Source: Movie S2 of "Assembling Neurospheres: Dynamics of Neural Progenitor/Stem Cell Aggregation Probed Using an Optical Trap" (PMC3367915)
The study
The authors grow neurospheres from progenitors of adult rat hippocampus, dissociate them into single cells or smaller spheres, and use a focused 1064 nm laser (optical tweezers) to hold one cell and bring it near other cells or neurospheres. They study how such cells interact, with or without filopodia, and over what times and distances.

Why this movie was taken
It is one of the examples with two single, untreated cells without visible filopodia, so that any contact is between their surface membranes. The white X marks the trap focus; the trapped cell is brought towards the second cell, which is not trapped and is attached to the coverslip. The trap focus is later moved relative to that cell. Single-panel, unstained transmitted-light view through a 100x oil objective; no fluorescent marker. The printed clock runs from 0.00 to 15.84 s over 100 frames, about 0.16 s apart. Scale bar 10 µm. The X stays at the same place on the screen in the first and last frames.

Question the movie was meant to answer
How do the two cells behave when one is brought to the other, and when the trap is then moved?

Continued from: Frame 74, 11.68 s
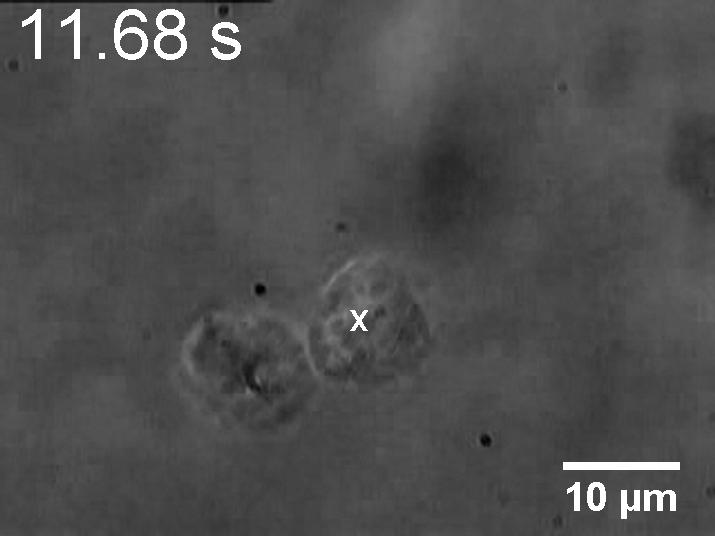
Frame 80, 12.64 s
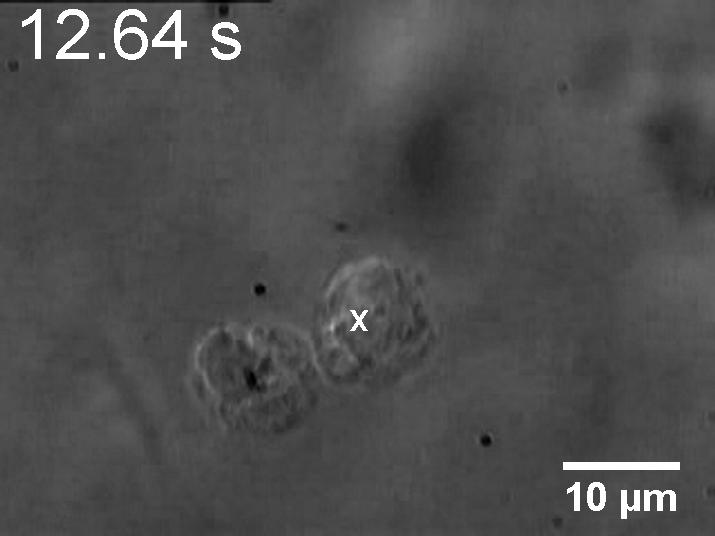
The progenitors remain joined side by side, with almost no load on them. The attached cell drifts about 1 µm in 0.96 s, but objects elsewhere in the chamber shift 1 to 2 µm in nearly the opposite direction, so the stage is not carrying it. The trapped cell moves about 0.3 µm, leaving its middle about 1.4 µm off the focus on the side away from its neighbour. The trap's balance for two joined cells could lie nearer their junction than the centre of one; off-centre gripping remains possible. The centres stay about 11.5 to 12 µm apart.

Both cells now show coarser granules and bumpier margins, with a notch in the attached cell's upper edge. The change builds up gradually across both cells while distant shadows also change, so a different optical plane explains it better than simultaneous blebbing or cortical contraction. The tighter-looking margin is probably a focus effect too: the shared edge is no broader, and a cleft still separates the cells at its upper end. Adhesive spreading is still not visible.

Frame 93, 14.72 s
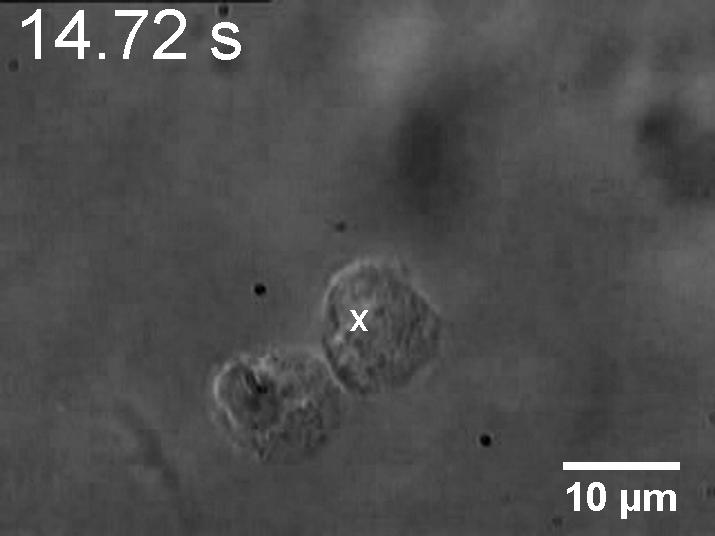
The joined pair is pivoting slowly in the trap, and its contact persists. The attached cell moves about 2.5 µm in 2 s, while objects elsewhere in the chamber stay within about 0.4 µm, so stage transport does not explain it. A blurred strand a few µm from the attached cell drifts much as that cell does; it may be attached to the pair, or both may feel a local flow. Light pulling unevenly on two irregular cells could also turn them slowly.

The trapped cell shifts only about 0.4 µm, while the centres stay 11 to 12 µm apart and the line joining them swings about 11°. Its granules turn at least as far in the same sense, so the trapped cell keeps roughly the same face toward its neighbour. Rigid turning with some rolling fits better than a contact that slips freely. Its middle remains about 1.7 µm off the focus, largely to the side, as a trap balancing two joined cells or an off-centre grip could produce.

After nearly 12 s of apposition, I see neither a broader junction nor a tether. The darkest flecks over the attached cell stay still while its outline moves, so they are probably dirt, not an inner body; the lobe itself travels with the cell.

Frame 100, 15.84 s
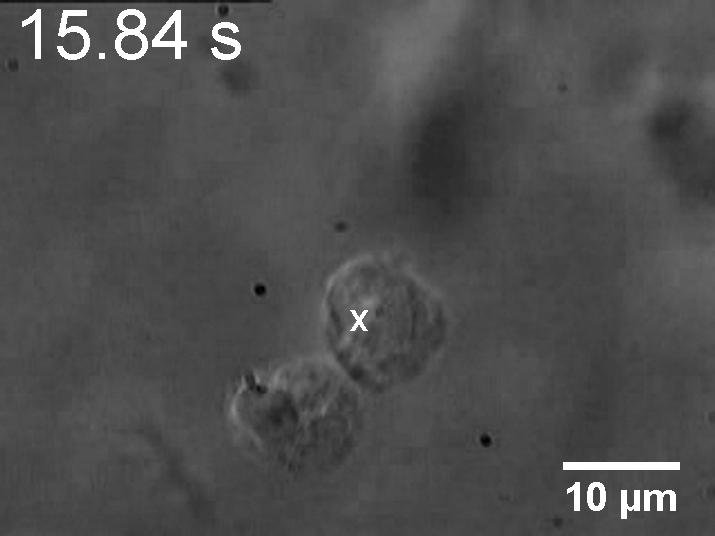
The progenitors end the movie still joined after about 13 s of apposition, and they now turn together. The line between their centres swings about 11°, and both cells' granules turn by about the same angle, so neither surface is sliding appreciably over the other. The attached cell moves about 2.2 µm, while objects elsewhere in the chamber shift about 1.4 µm in partly the same direction; a small stage movement probably contributes, but does not account for the whole swing.

The trapped cell shifts about 0.7 µm, partly away from its neighbour, and its middle remains about 2 µm off the focus. A push at the junction, drag, and the trap's balance for two joined cells could all contribute.

The centres stay about 11 µm apart, with no broader junction or tether. What the contact has shown is resistance to the long pull against the medium, followed by lasting attachment under little load. This movie does not report whether it has strengthened since, because no second pull was made.

One refinement: stationary flecks now separate from a diffuse dark body that travels with the attached cell, so a genuine internal structure or fold lies there, its identity uncertain.

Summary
Neural progenitors in a neurosphere are thought from other work to be held together partly by N-cadherin, which needs nearly touching membranes and usually gains strength as actin is recruited. Here two dissociated progenitors start about 8 µm apart (0.00 s). The stage carries the attached cell to the trapped one, and their edges meet within resolution at about 2.72 s. The stage runs on for several µm without the attached cell, so its hold on the coverslip has given way or was light (2.88 s). The pair then rests in contact until 6.24 s.

From 6.24 to 9.76 s the stage reverses and moves about 80 µm past the trap, as objects elsewhere in the chamber show. The formerly attached cell does not go with it. It swings about 75 to 80° around its trapped neighbour until it trails downstream, at a spacing of 11 to 12 µm, and the junction then carries tension against the flow (8.96 to 9.44 s). When the stage stops, the trap recoils and tows both cells (9.76 to 10.40 s). They then pivot back by about 45° and are still joined at 15.84 s.

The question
The movie answers this. Brought together without visible filopodia, the cells come into membrane apposition for about 3.5 s. When the trap is then moved relative to the chamber, the second cell leaves its place and moves with the trapped one, so the two adhere. In the study's EGTA-treated pair, after roughly 5 s of contact, the same manoeuvre leaves the untrapped cell to move away with the chamber and the cells separate.

The molecule is not shown. A calcium-dependent bond, such as N-cadherin, fits that comparison, but a filament too fine to see could contribute.

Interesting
1. About 3.5 s of contact gives a junction that holds an estimated 2 to 3 pN, or more near the glass (8.96 to 9.76 s). Very few cadherin bonds would suffice: single rupture events in fibroblast pairs had medians of about 36 to 52 pN after 2 s [PMC8190030]. I am confident of the adhesion, but not of the force or molecule. Faster pulls after set contact times, with N-cadherin blocking, would measure both.

2. The contact first shifts over the trapped cell (6.40 to 7.04 s), then both cells turn together (7.20 to 8.16 s), as if the junction had become fixed. Bonds accumulating under load are one explanation; less force along the surface is another. Imaging labelled cadherin and actin during a pull would decide.

3. With the chamber nearly still, the pair slowly pivots and the trapped cell rests 1 to 2.5 µm off the focus (5.28, 11.68 to 14.72 s). The trap may balance two joined, irregular cells differently from one, or a local flow may turn them. I am sure of the motion but not its cause. Repeating it at several laser powers, with and without a neighbour, would test this.

